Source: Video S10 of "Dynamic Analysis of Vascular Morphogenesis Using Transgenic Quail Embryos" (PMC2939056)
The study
The authors made transgenic quail, Tg(tie1:H2B-eYFP), whose endothelial cell nuclei are fluorescent, and filmed and tracked these cells in living embryos cultured outside the egg while early blood vessels form.

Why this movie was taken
Wide-field imaging could not resolve depth well, so two-photon microscopy was used to follow the paired forming dorsal aortae, beside somites 2-6, from stage 11 through 12, with no treatment. Both panels are transverse views of the 3D volume. Top: H2B-eYFP nuclei (green); the bright signal in the midline is non-specific excitation of yolk. Bottom: the tracked endothelial cells as spheres, coloured by the half of the aortic wall in which each was first detected: orange dorsal (upper), cyan/blue ventral (lower). The z-stack is 111 µm deep in 3 µm steps. The caption gives one stack per 7.5 min for 6.5 h; the printed clock runs from 0 to 5 h 34 min 40 s over 41 frames. No scale bar; the box has unlabelled ticks.

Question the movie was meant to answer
How do endothelial cells of the dorsal and ventral walls of the forming aortae behave over time, seen in cross section?

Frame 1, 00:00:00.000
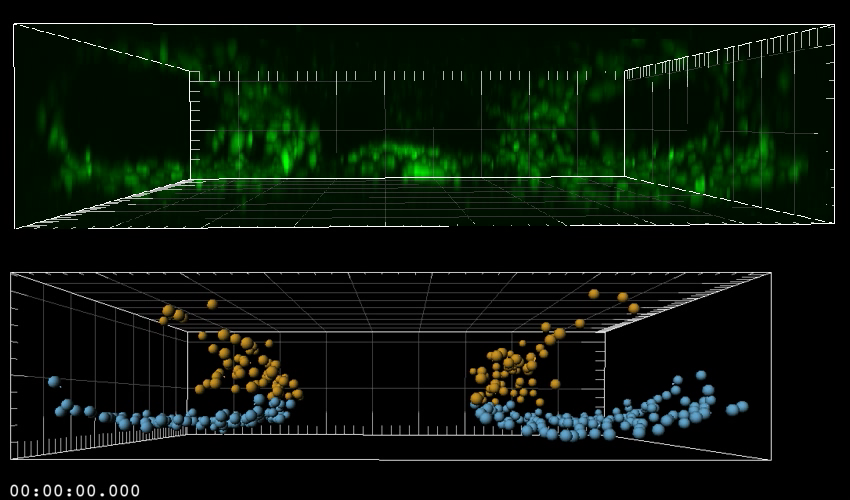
The system is a pair of forming dorsal aortae, seen in cross section beside somites 2-6. In bird embryos, angioblasts from splanchnic mesoderm form paired cords that remodel into vessels from about stage 9 and shift toward the midline from stage 10 (PMC7717972), a process called vasculogenesis. So at stage 11 each aorta may already hold a narrow lumen. The ventral wall normally continues laterally into the vascular plexus of the splanchnic mesoderm, which leads toward the yolk sac. Here the tie1 promoter drives H2B-eYFP, so each endothelial nucleus reports its cell's position while membranes and lumen stay unseen. Tracking will test whether dorsal and ventral wall cells keep their places, mix or move differently as the vessels take shape.

At the start, each aorta is already populated. Ventral cells form a thin, nearly continuous sheet reaching far laterally, while most dorsal cells crowd into a medial mound, with only a few scattered higher and more laterally. The two groups meet at the medial edge, probably where the wall folds from floor to roof. Their separation is partly by definition, since labels follow first position, and the view overlays several axial levels. No tracked cells occupy the midline, where the signal is yolk; what keeps endothelial cells out of it cannot be told from these frames.

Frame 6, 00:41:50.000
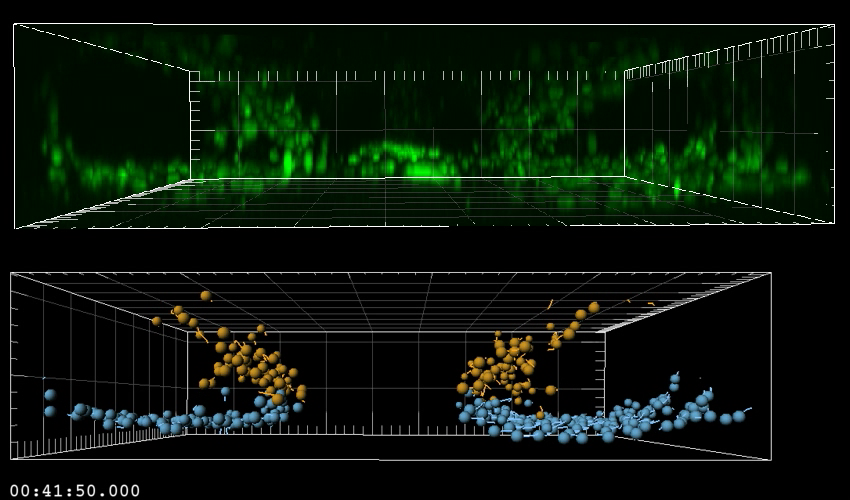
The endothelial cells of both walls are already on the move, while the dorsal and ventral walls keep their overall identity. Tracks look short and varied here because the main movement runs along the line of sight. In the companion longitudinal recording, about nine in ten early steps in both walls head the same way along the body axis, probably toward the heart, and ventral cells drift toward the midline more than dorsal ones do. So the cells travel as a loosely ordered population, and what this view shows is mainly the sideways and up-down part, over a floor that stays nearly continuous.

A few cells do cross between territories. In one aorta, a ventral-origin cell now sits above the floor, its track trailing below it; in the other, a dorsal-origin cell has dropped to the ventral layer. These cells may be bridging the lumen or passing around the wall, but membranes would be needed to tell.

In the first aorta, the dorsal nuclei now form a clearer oblique band with a nucleus-poor space beneath, consistent with a widening lumen. The other aorta's medial edge has edged slightly toward the midline, as medial drift of its cells would produce. Some scattered upper dorsal cells shift higher, though perspective could make movement along the body axis look like this, and several of their tracks end, so their fate is unknown.

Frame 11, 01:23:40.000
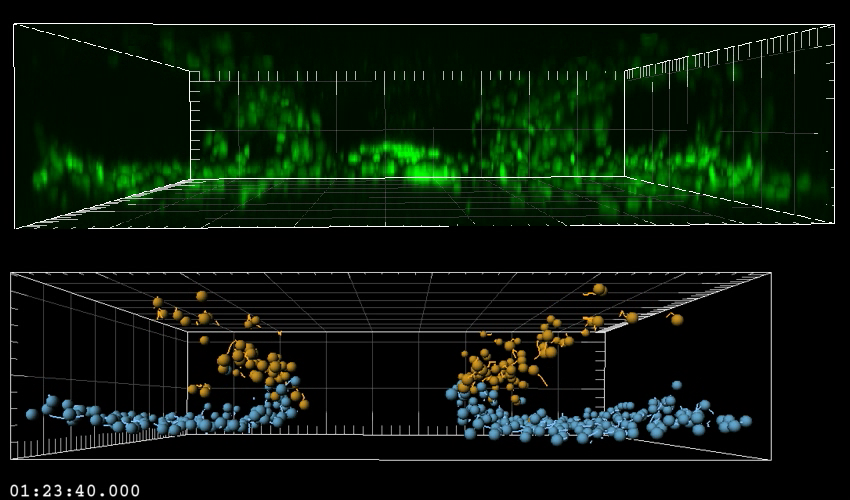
The walls of both aortae are becoming better defined, and the medial wall is now partly built by cells that began in the floor. At the medial edge of each vessel, ventral-origin cells stand higher than before, forming an upturned rim that meets the dorsal cells. This suggests that cells slide around the curved wall, though rounding of the vessel could also lift them.

Some crossing continues through the interior. In the first aorta, the ventral-origin cell noted earlier climbs on into the dorsal group; in the other, a dorsal cell sitting below its group moves abruptly upward to join it late in the interval. Such clearing would help open a lumen, but nuclei alone cannot show one.

The second aorta's dorsal cells now trail laterally in a longer oblique band. Some outer cells are newly tracked, so this could reflect movement, entry into the volume or new reporter detection. Most floor cells still stay ventral.

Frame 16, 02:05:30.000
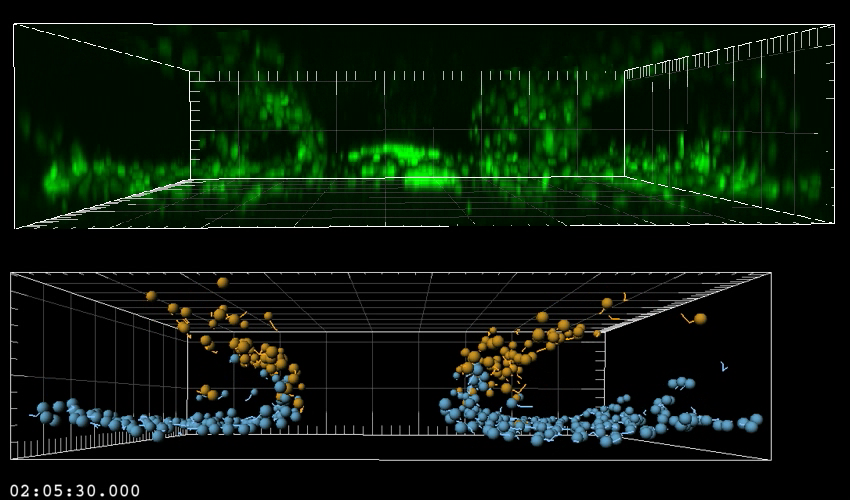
Both aortae are taking on a tube-like outline, with the roof thinning into an arch over a curved medial wall and a floor that stays in place. In the first aorta, dorsal cells now form a slanting band that meets ventral-origin cells at the medial edge, and the reporter signal shows a clearer dark space inside. This strengthens the lumen reading, but the space is not simply emptying: at least two ventral-origin cells climb step by step off the floor into it, one reaching a pair of dorsal-origin cells already hanging there. They may be crossing along strands or the wall at another axial level. In quail, endothelial cells also come loose from aortic walls once flow starts (PMC3667859), so poor attachment is another possibility.

The second aorta seems less cleared, with dorsal cells still crowded medially, but its outer dorsal cells align into a thinner roof, with several tracks running along it. Those cells may be spreading along a shared surface, perhaps the underside of the somites, although travel along the body axis seen in perspective would add to the effect. Its lower medial wall, built of ventral-origin cells, bulges farther toward the midline.

In this vessel one ventral cell rises abruptly from the floor, then sits lower again, so an upward excursion need not mean joining the roof. Farther laterally, a few ventral cells sit above the floor, possibly in plexus vessels.

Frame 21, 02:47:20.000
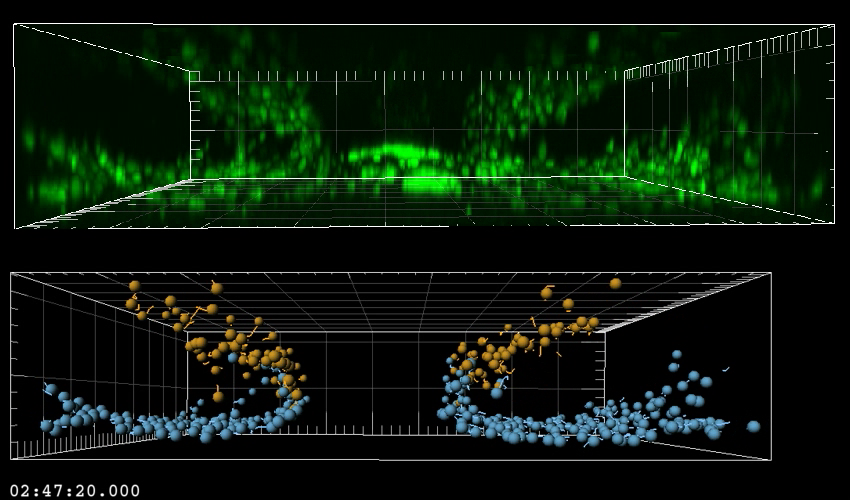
The second aorta now catches up with the first. Its crowded dorsal cells spread into a thinner roof slanting up and outward, while the space between roof and floor empties of nuclei in both the reporter signal and the tracks. Clearance is gradual, and probably combines cells joining the wall with lumen expansion pushing roof and floor apart, though only membranes or plasma could show a true lumen.

A minority of cells still moves between the walls. One ventral-origin cell in the second aorta climbs to the underside of the dorsal group and is still there at the end, having dipped slightly, so this excursion has lasted longer. In the first aorta, another ventral-origin cell rises quickly from the floor to the dorsal-origin cells hanging in mid-interior, and one of those dorsal cells then begins to sink. Traffic through this interior therefore runs both ways, while the dorsal band above extends laterally.

Far laterally on both sides, ventral cells now fan upward, and the reporter signal tilts too. Because neighbours share this change while the medial walls hardly shift, the splanchnic tissue is probably lifting or bending, carrying its plexus along, although newly tracked cells add to the effect.

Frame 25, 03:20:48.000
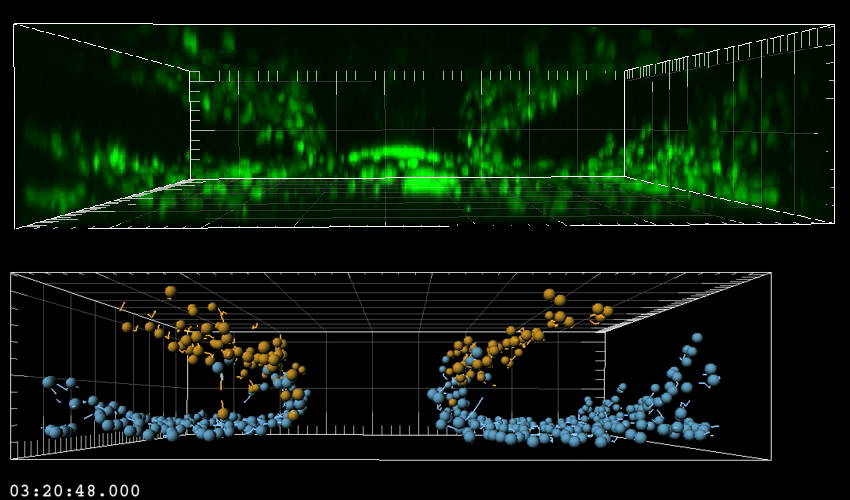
The interiors of both aortae keep clearing, as cells leave them in both directions. In the second aorta, the ventral-origin cell that had lingered beneath the dorsal group drops rapidly, moving medially as it falls, to the corner where floor meets medial wall, so its longer excursion was also reversible. Another ventral-origin cell, at the top of the medial wall, moves in among the roof cells. In the first aorta, two cells part company in mid-interior: a dorsal-origin cell descends almost to the floor while a ventral-origin cell that appears just above it rises close to the roof. Another dorsal-origin cell lies low in the medial wall. Exchange therefore runs both ways, though most cells keep their side.

The second aorta's roof thins into a steeper slanting row, and its medial wall bulges slightly farther toward the midline.

Laterally, ventral cells now separate into a rising upper row and a lower row that stays down, with matching reporter bands most distinct beside the first aorta. This weakens my idea that the whole tissue lifts: plexus vessels may be opening between the rows, or folding at different axial levels may be superimposed.

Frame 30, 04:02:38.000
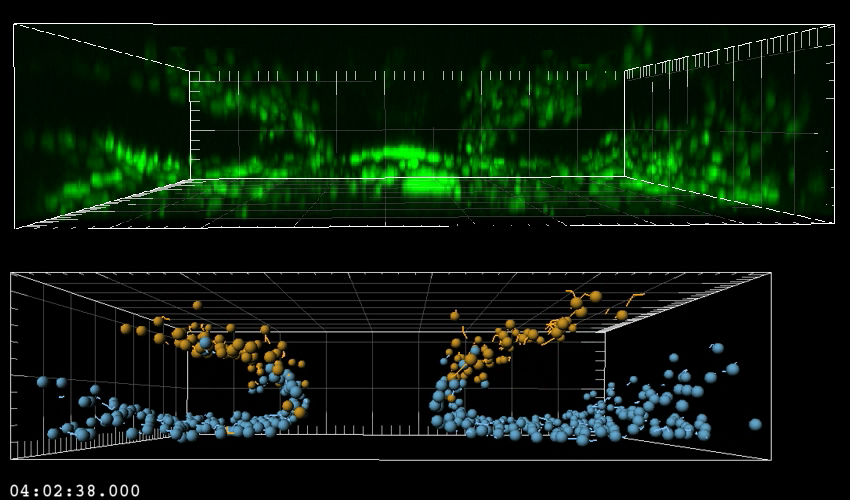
The first aorta's central interior now becomes almost free of tracked nuclei as its crossing cells reach opposite walls. The descending dorsal-origin cell sinks into the floor layer, but its track then ends, so how long it stays is unknown. Two ventral-origin cells, one long suspended beneath the roof and one that rose more recently, work into the dorsal row, where at least one remains visible. Some crossings thus end at a new wall, unlike the earlier reversible excursions. Cells may be exploring both surfaces before adhering, though I am guessing at the mechanism. A small mixed cluster still hangs where this roof meets the medial wall.

That aorta's roof also flattens into a tighter arch. In the second aorta, outer roof cells travel upward and outward with aligned tracks, while the floor barely changes height. The roof may be extending laterally, but cells advancing along the body axis toward the viewer would drift outward in the same way, and the longitudinal recording shows mostly axial movement of dorsal cells. Perspective therefore probably explains part of it.

Laterally, the reporter in the first aorta's plexus resolves into two bands converging toward the vessel, which fits spaces opening between vascular layers. Beside the second aorta, ventral cells spread into a broader fan that partly fills the former gap, so superimposed axial levels remain possible there.

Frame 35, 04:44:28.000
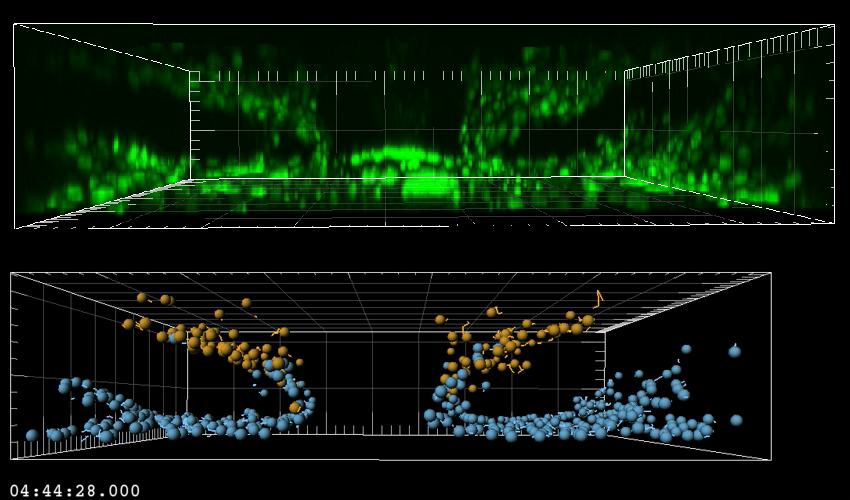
The aortae now hold a tube-like shape, with the remodelling confined mostly to their edges. Both lower medial walls bulge slightly closer to the midline, and the first aorta's central interior stays nearly free of tracked nuclei, although a few cells still hang beneath the inner end of its roof. Two dorsal-origin cells low in its medial wall sit among ventral-origin neighbours for most of this interval and draw together, but only one can be seen at the end. They show that the wall is of mixed origin there, without showing that the mixture is lasting.

The second aorta's roof stops reaching upward and outward. Its highest cells rise, then their tracks end, probably as they leave the volume or are lost, so the lower outline is not clear evidence of retreat. Late on, several dorsal cells appear beneath the roof, possibly newly tracked, so clearance there is incomplete.

Laterally, ventral cells sort into clearer upper and lower rows on both sides. This favours spaces opening within the plexus, although the reporter shows them distinctly only beside the first aorta.

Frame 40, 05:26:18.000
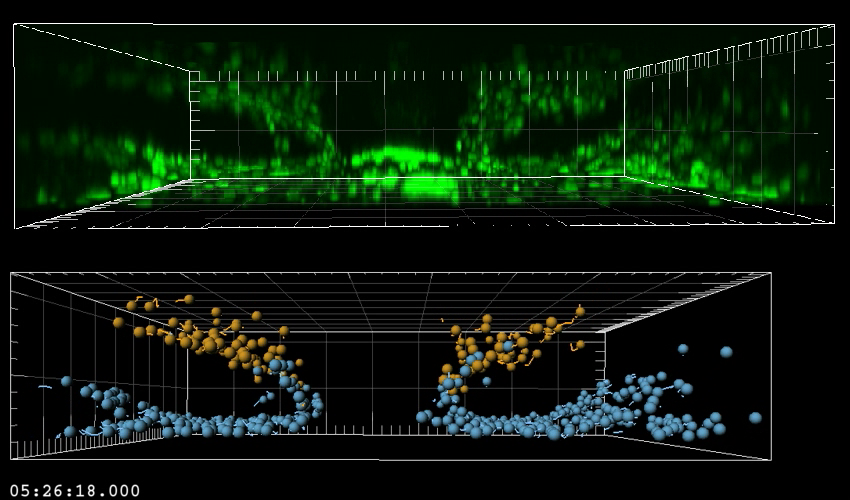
The aortae mostly consolidate now, but ventral-origin cells still move through the medial side. Both lower medial walls, built mainly of such cells, bulge slightly closer to the midline. In the first aorta, a ventral-origin cell climbs from the floor, its track trailing down and laterally, toward another that hangs inside the medial wall and sinks slightly. The two end up side by side, so that interior is less clear than before. They could be spanning the lumen, or be loosely held luminal cells.

Some mixing persists in the second aorta's roof, where ventral-origin cells stay embedded and one shifts laterally among dorsal neighbours, while another remains suspended beneath them. This suggests starting position does not fix a cell's fate. The remaining dorsal-origin cell low in the first aorta's medial wall stays there until late, then is no longer visible as a nucleus, so its fate is open.

Laterally, the second aorta's floor climbs in a thicker slope, also seen in the reporter, perhaps beginning a lateral wall. The gap below the roof persists, so closure is not shown. Beside the first aorta, the outermost lower-row tracks end, which may be loss from the volume.

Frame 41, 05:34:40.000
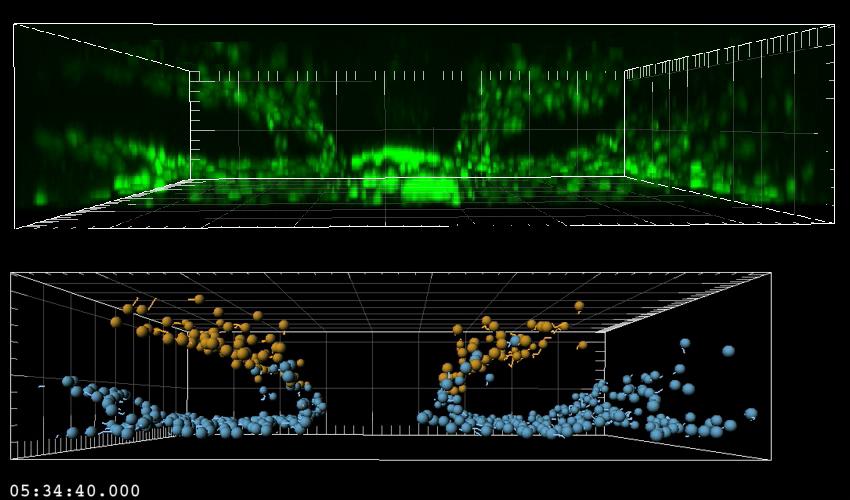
Both aortae hold their shape over these last eight minutes: open-centred profiles with roof, medial wall and floor in place. Dorsal cells in both vessels sit slightly higher on average, most clearly in the second aorta, where several beneath the roof shift up toward it with their tracks trailing below. The ventral-origin cell suspended nearby rises a little too. Some may be joining the roof, but the shared, short step and the lack of a matching lift in the second roof's reporter signal make a small tissue movement or tracking error as likely. In the first aorta, one of the two cells inside the medial wall also edges up past its neighbour, and both remain, so neither interior is fully cleared.

Across the movie, most cells keep to the half of the wall where they were first tracked, while a minority cross, some reversibly. The medial wall is the main zone of mixing. Laterally, floor and roof still do not meet, so the aortae probably remain open to the plexus. Nuclei alone cannot show whether the walls are sealed or the lumens carry flow, although in quail blood flow normally begins at about stage 10 (PMC3667859).

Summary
Endothelial cells build up each dorsal aorta while travelling, arranging themselves around a space as neighbouring tissues probably help shape it. At 0 h, ventral cells form a broad floor and dorsal cells a crowded medial mound. By 1 h 24 min, ventral-origin cells have risen into the medial wall, giving each vessel a curved edge. Between about 2 h and 3 h 20 min, the mounds spread into slanting roofs and the interiors lose most of their nuclei, the first aorta ahead of the second, though a few cells cross in both directions and some return. From 4 h 44 min to 5 h 35 min, the tube-like profiles persist while the lower medial walls edge closer to the midline and ventral cells form upper and lower rows laterally. The end-on view hides the main movement: the companion longitudinal recording shows most cells of both walls moving the same way along the body axis, probably toward the heart, with ventral cells also moving medially. Floor and roof stay separate laterally, so the aortae are probably still open to the plexus. The emptied spaces are probably lumens that widen rather than first open here, since bird aortae coalesce from about stage 9 (PMC7717972), but nuclei show neither membranes nor flow.

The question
The movie answers partly. Most tracked cells stay in the half where they were first detected: the floor remains a low, continuous layer, while dorsal cells spread from a mound into a roof (compare 0 h, 3 h 20 min and 5 h 35 min). The walls differ in movement: both travel axially, but ventral cells move toward the midline more, as the longitudinal view shows, which fits their build-up in the medial wall. A minority cross or mix, chiefly through the medial wall, where ventral-origin cells rise from 1 h 24 min and lie among roof cells at 4 h 44 min, and some through the interior. The 3 h 20 min frame shows a dorsal-origin cell descending almost to the floor as a ventral-origin cell nears the roof. Late-detected cells are labelled by where they first appear, short or lost tracks hide fates, and axial levels overlap, so exchange rates remain uncertain.

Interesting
First, the aortae's medial edges approach each other, led low down by ventral-origin cells. The second aorta seems to move more here, but in the longitudinal view both sides shift by similar amounts and the gap narrows by about a third on average, so the asymmetry may come from projection. This could be an early step toward fusion, which in birds is reached at about stage 13 (PMC7717972), or vessel widening. I am confident of the narrowing, less of its cause. Tracking notochord and somites alongside, and removing a stretch of notochord, would test this.

Second, some cells cross the interior and return. They may sample both walls before adhering, be pulled along transient cords, or be loosely attached: quail aortae shed endothelial cells into the blood once flow starts (PMC3667859). I am moderately sure of the movements and unsure of the mechanism. Membrane and VE-cadherin reporters, with a lumen dye, would distinguish these.

Third, lateral ventral cells separate into two rows, clearest beside the first aorta. Plexus spaces may be opening there, though overlapping axial levels could mimic this; confidence is low to moderate. Thin single-level reslices and plasma dye would test it.

